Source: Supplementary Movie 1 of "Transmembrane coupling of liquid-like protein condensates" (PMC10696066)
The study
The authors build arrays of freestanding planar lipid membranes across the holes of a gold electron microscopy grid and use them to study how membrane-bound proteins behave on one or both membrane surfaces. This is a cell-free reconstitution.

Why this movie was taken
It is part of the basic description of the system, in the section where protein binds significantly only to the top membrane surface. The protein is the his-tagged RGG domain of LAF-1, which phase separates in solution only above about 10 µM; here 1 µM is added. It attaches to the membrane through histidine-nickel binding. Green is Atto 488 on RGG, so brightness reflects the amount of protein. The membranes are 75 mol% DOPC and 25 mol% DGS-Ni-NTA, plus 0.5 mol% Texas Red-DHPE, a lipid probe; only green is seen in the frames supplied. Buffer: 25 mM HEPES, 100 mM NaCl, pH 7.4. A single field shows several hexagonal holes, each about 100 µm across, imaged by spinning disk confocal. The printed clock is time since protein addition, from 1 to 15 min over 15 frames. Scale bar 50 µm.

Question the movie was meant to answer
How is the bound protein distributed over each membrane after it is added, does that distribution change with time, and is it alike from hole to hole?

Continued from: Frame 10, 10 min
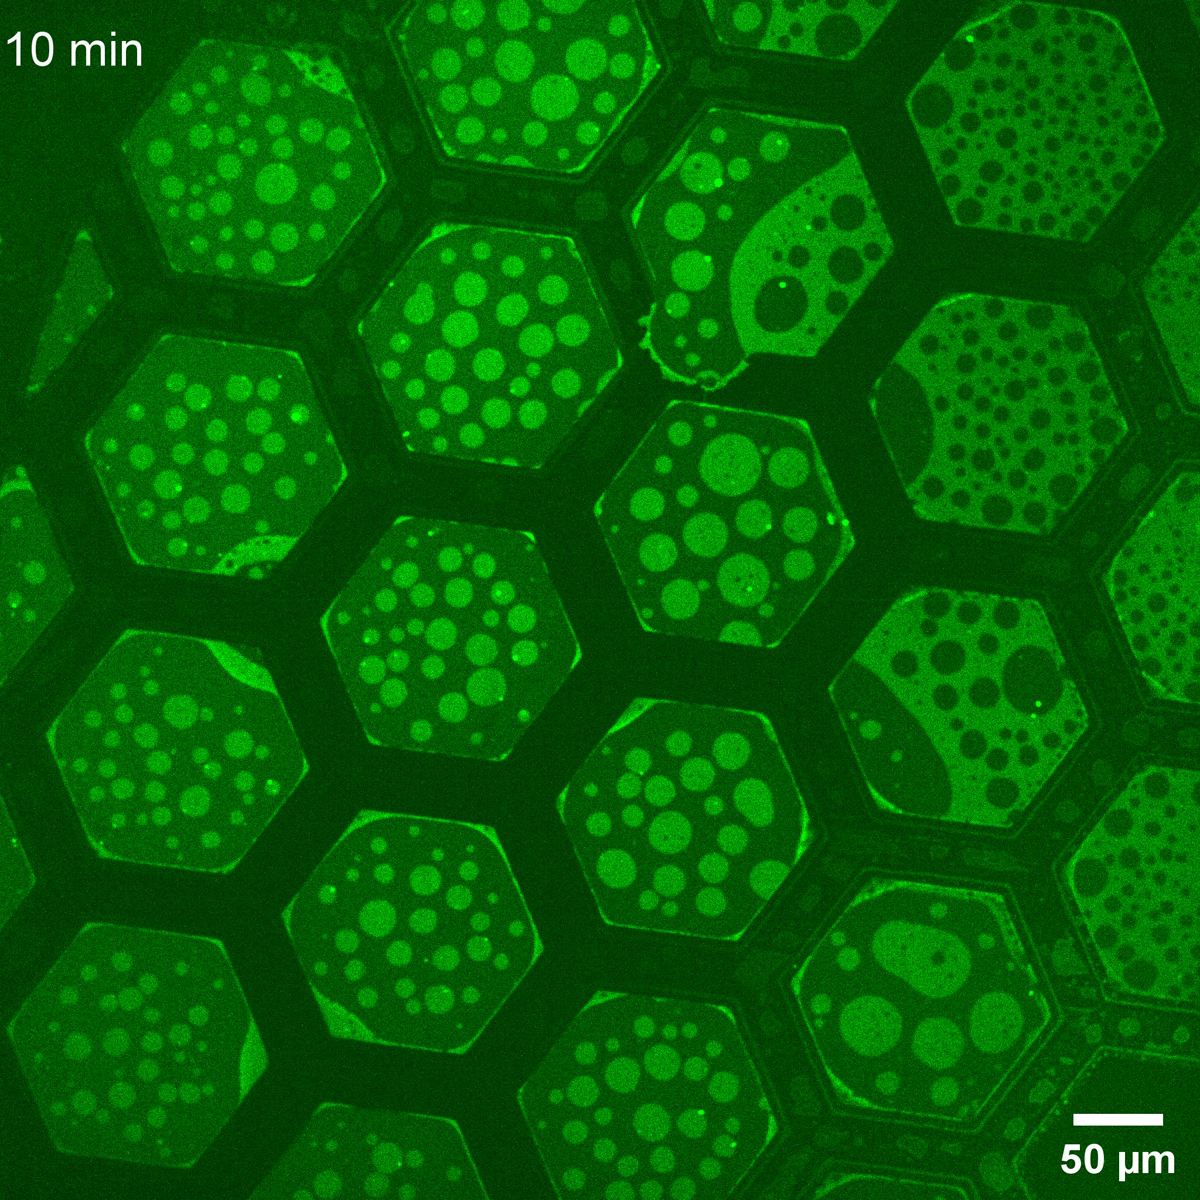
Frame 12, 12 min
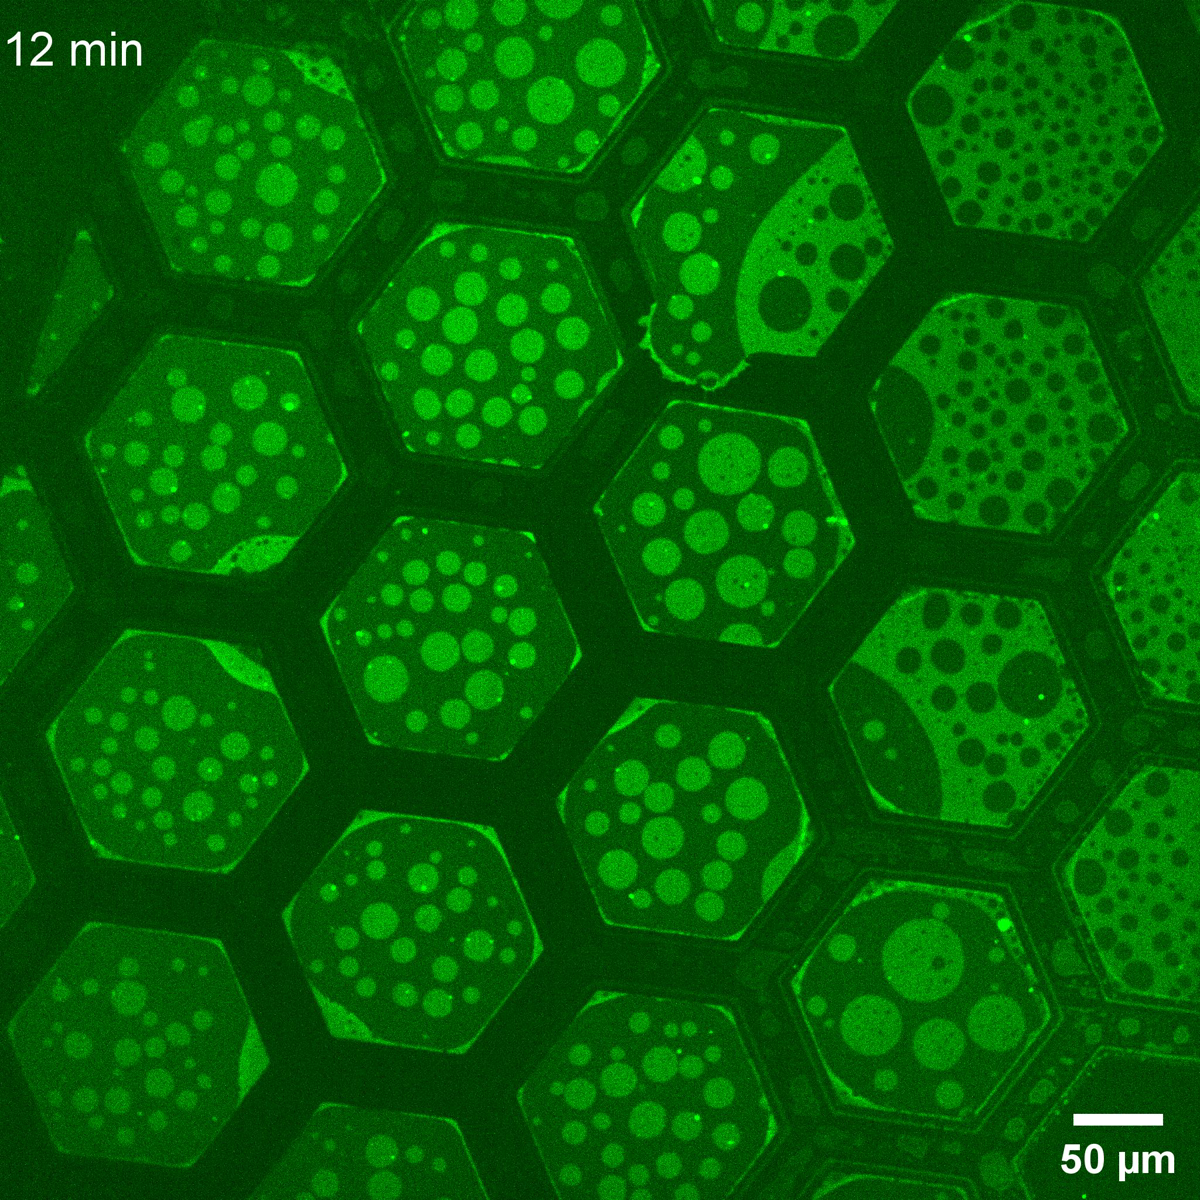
The RGG layer keeps coarsening by fusion, and the fused domains still relax like fluid. The 55 µm bean became almost circular by 11 min and is now a disc roughly 47 µm wide, while smaller pear- and bean-shaped mergers in two other membranes also rounded by 11 min. Domains of different sizes thus all relaxed within about a minute, too fast for this sampling to show whether larger ones are slower.

New fusions consolidated discs in several sparse membranes; in one central hole, two neighbouring discs near the edge merged into a single larger one.

The border also captures protein-rich domains: a disc in the large-island membrane reached the edge and became a cap, and an edge-bound disc in another hole flattened along its wall. Edge contact probably shortens the costly phase boundary.

The outermost membranes changed little, with their protein-poor pools persisting, so holes remain at different stages of coarsening.

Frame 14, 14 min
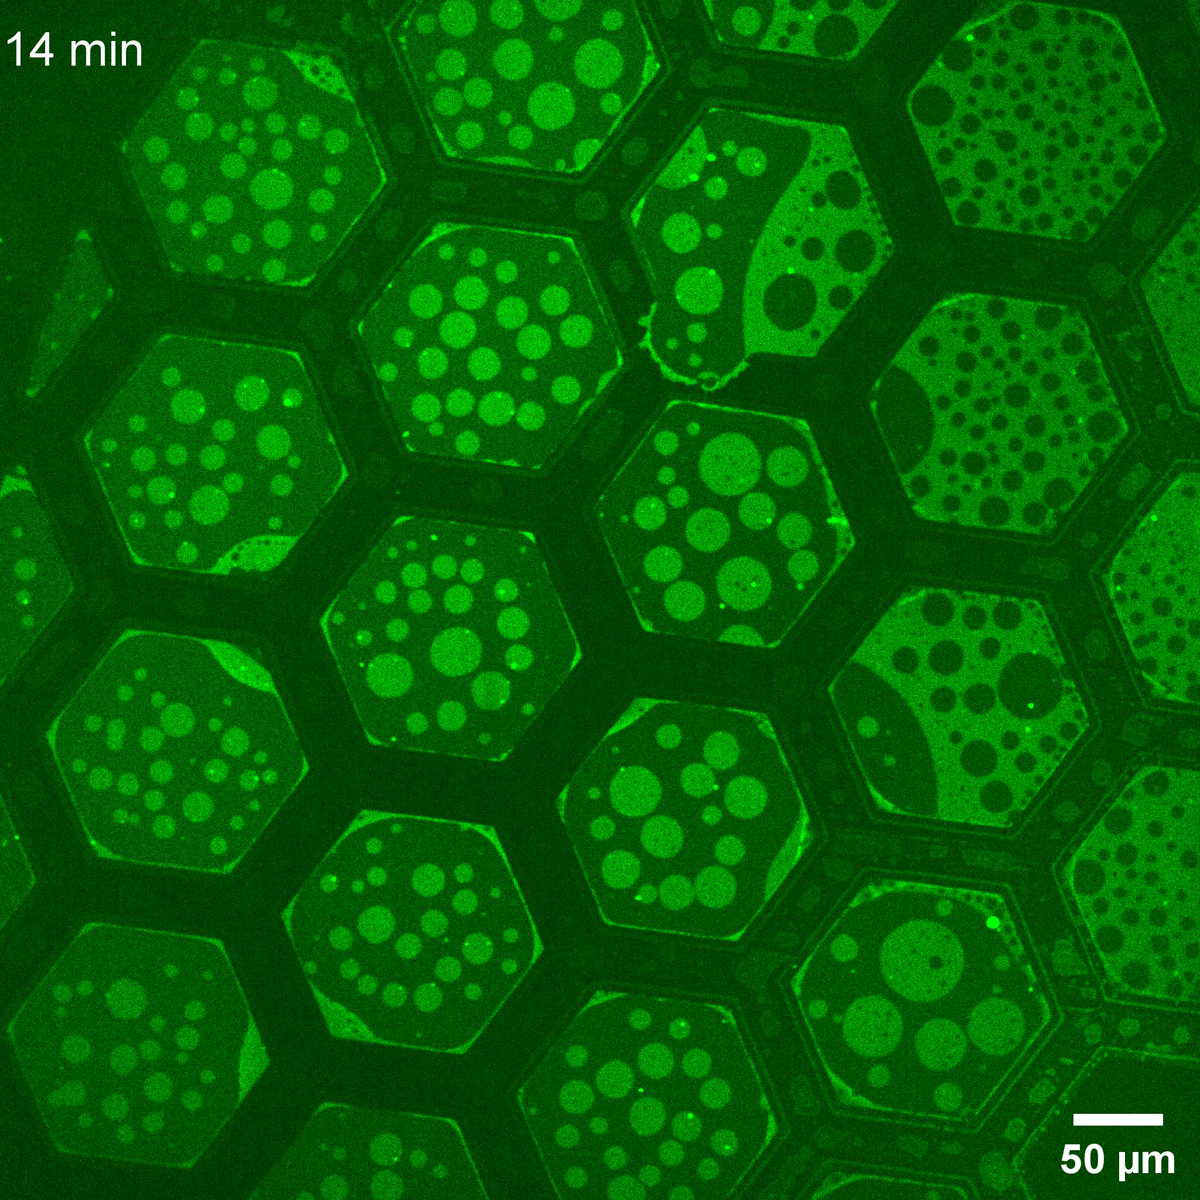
The RGG layer continues to coarsen by fusion while phase proportions within each membrane stay visibly similar. In a central hole, two neighbouring discs still separate at 13 min had become one round disc by 14 min, of about the size expected if area were conserved. This favours coalescence over protein uptake from the surrounding layer, and the domains still behave as fluids 12 min after demixing began. Comparable mergers occurred in several sparse membranes.

In the large-island membrane, two discs fused and rounded. The island's tip, held at a corner through 13 min, had spread along the adjoining edge by 14 min, while its bulging front drew back, leaving an S-shaped boundary. The contact point probably slipped off the corner or joined protein-rich material at the rim; the S-bend suggests incomplete relaxation.

The membrane with the largest discs barely changed, as did the outermost protein-rich layers. With fewer or slower domains, encounters are probably rarer, so coarsening remains uneven across holes.

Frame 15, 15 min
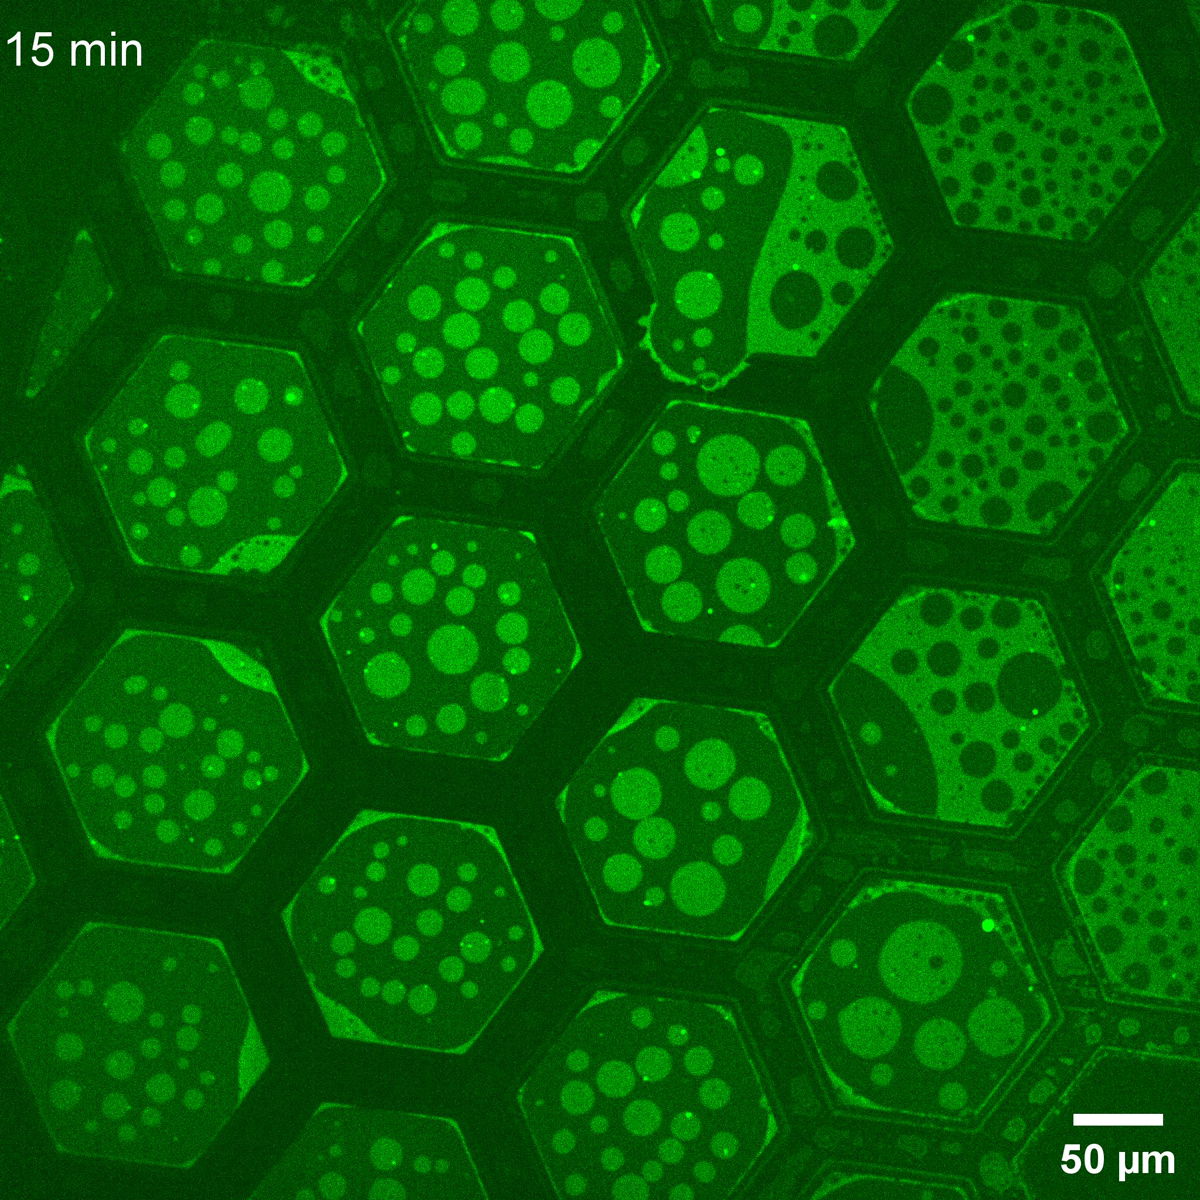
The RGG layer is still coarsening by fluid fusion at the last time point. In one central membrane two separate pairs of protein-rich discs each fused within this minute. One pair, already almost touching, became a round disc about 30 µm wide, close to the size expected if area is conserved. Similar fusions occurred in other membranes, including one product still elliptical and probably caught before line tension had rounded it.

The large island's boundary relaxed from an S toward a straighter line: its upper part advanced about 10 µm along the edge while the lower front stayed almost still. This supports my reading that the S was a shape still relaxing after the corner contact was lost.

The membrane with the largest discs and most protein-rich layers changed little. Bound RGG therefore ends as two coexisting liquid phases, with proportions and domain sizes differing between holes. Ongoing fusion shows the domain pattern has not reached equilibrium by 15 min.

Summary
Fluid bilayers carrying nickel-NTA lipids capture his-tagged RGG from a 1 µM solution. Binding concentrates these disordered chains in a thin layer, where weak mutual attractions probably outweigh mixing. At 1 min RGG looks uniform on nearly every membrane. By 2 min the membranes along one side of the field hold many small protein-rich patches, and demixing then sweeps across the array, crossing some holes from one side to the other at 3 min. By 4 min most have demixed, as protein-rich discs in a protein-poor layer, as branched strips, or as protein-poor pools in a protein-rich layer. The outermost intact membranes follow by 5–6 min.

The domains then coarsen, mainly by fusion. Strips round up, touching discs become single discs within about a minute with area conserved, and some domains spread against the hole edge, as expected for two-dimensional liquids with line tension. One fused domain was bean-shaped at 10 min and a disc about 47 µm wide by 12 min. Sparse membranes go from about 40–55 discs at 4 min to about 20 at 15 min, and fusions are still occurring then, so the pattern has not equilibrated. Protein-poor pools coarsen less evenly: from 6 to 15 min they nearly halve in one late membrane but fall only about a tenth in two others.

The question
The movie answers most of the question clearly. Bound RGG starts apparently uniform (1 min), separates into protein-rich and protein-poor phases (2–6 min), then coarsens into fewer, larger domains (8–15 min). Within most membranes the protein-rich share of the area stays nearly constant once demixing is complete, so coarsening rearranges the phases more than it changes their amounts. Nearly all intact membranes demix, but not alike: the 4 and 15 min frames show discs on some, protein-poor pools on others, and both layouts in one hole. At 15 min the protein-rich share runs from about a quarter to about four fifths. Onset and domain size differ too.

Why they differ is only partly answered. Uneven illumination and unbound protein confound comparisons of bound amount. Both phases dim with time while the brightness difference between them holds or grows, which points to fading unbound signal more than to bleaching. The lipid probe is not shown. The two faces are not resolved separately, but protein-rich domains within a hole share one main brightness; in a companion recording of same-side fusions, smaller, brighter domains lie within dimmer ones, a layering not obvious here. One-minute sampling leaves the demixing mechanism open.

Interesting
First, layout varies in order across the field: early-demixing membranes end with a small protein-rich share, late ones with a large share. The share follows position along the grid very closely, better than it follows starting brightness. Bound protein, nickel-lipid content or protein arrival may vary along the grid. A companion membrane with 15 instead of 25 mol% nickel lipid has a protein-rich share under a fifth, which would fit a role for nickel-lipid content but is one membrane at an early stage. The pattern is clear, the cause uncertain. Flat-field-corrected imaging of both labels, with mixed or reversed protein addition, would test this.

Second, tiny protein-poor dots sit inside protein-rich regions. Some are visible by 4–5 min, as branched patterns close up, and dots are still present at 15 min, with more seen in some large discs. The rich phase may have trapped material while fusing, or be demixing again as its composition drifts. My confidence is low to moderate. Faster, higher-resolution imaging and photobleaching recovery could separate these.

Third, near-neighbour discs often stay apart for minutes, though discs that fuse round up within about a minute; in a companion recording a disc about 10 µm wide absorbed a neighbour and rounded within about 20 s. Slow diffusion could explain the persistence, as could repulsion from charge or membrane bending. I am confident of the persistence, not of any repulsion. Tracking pair distances, varying salt and taking vertical sections would test it.

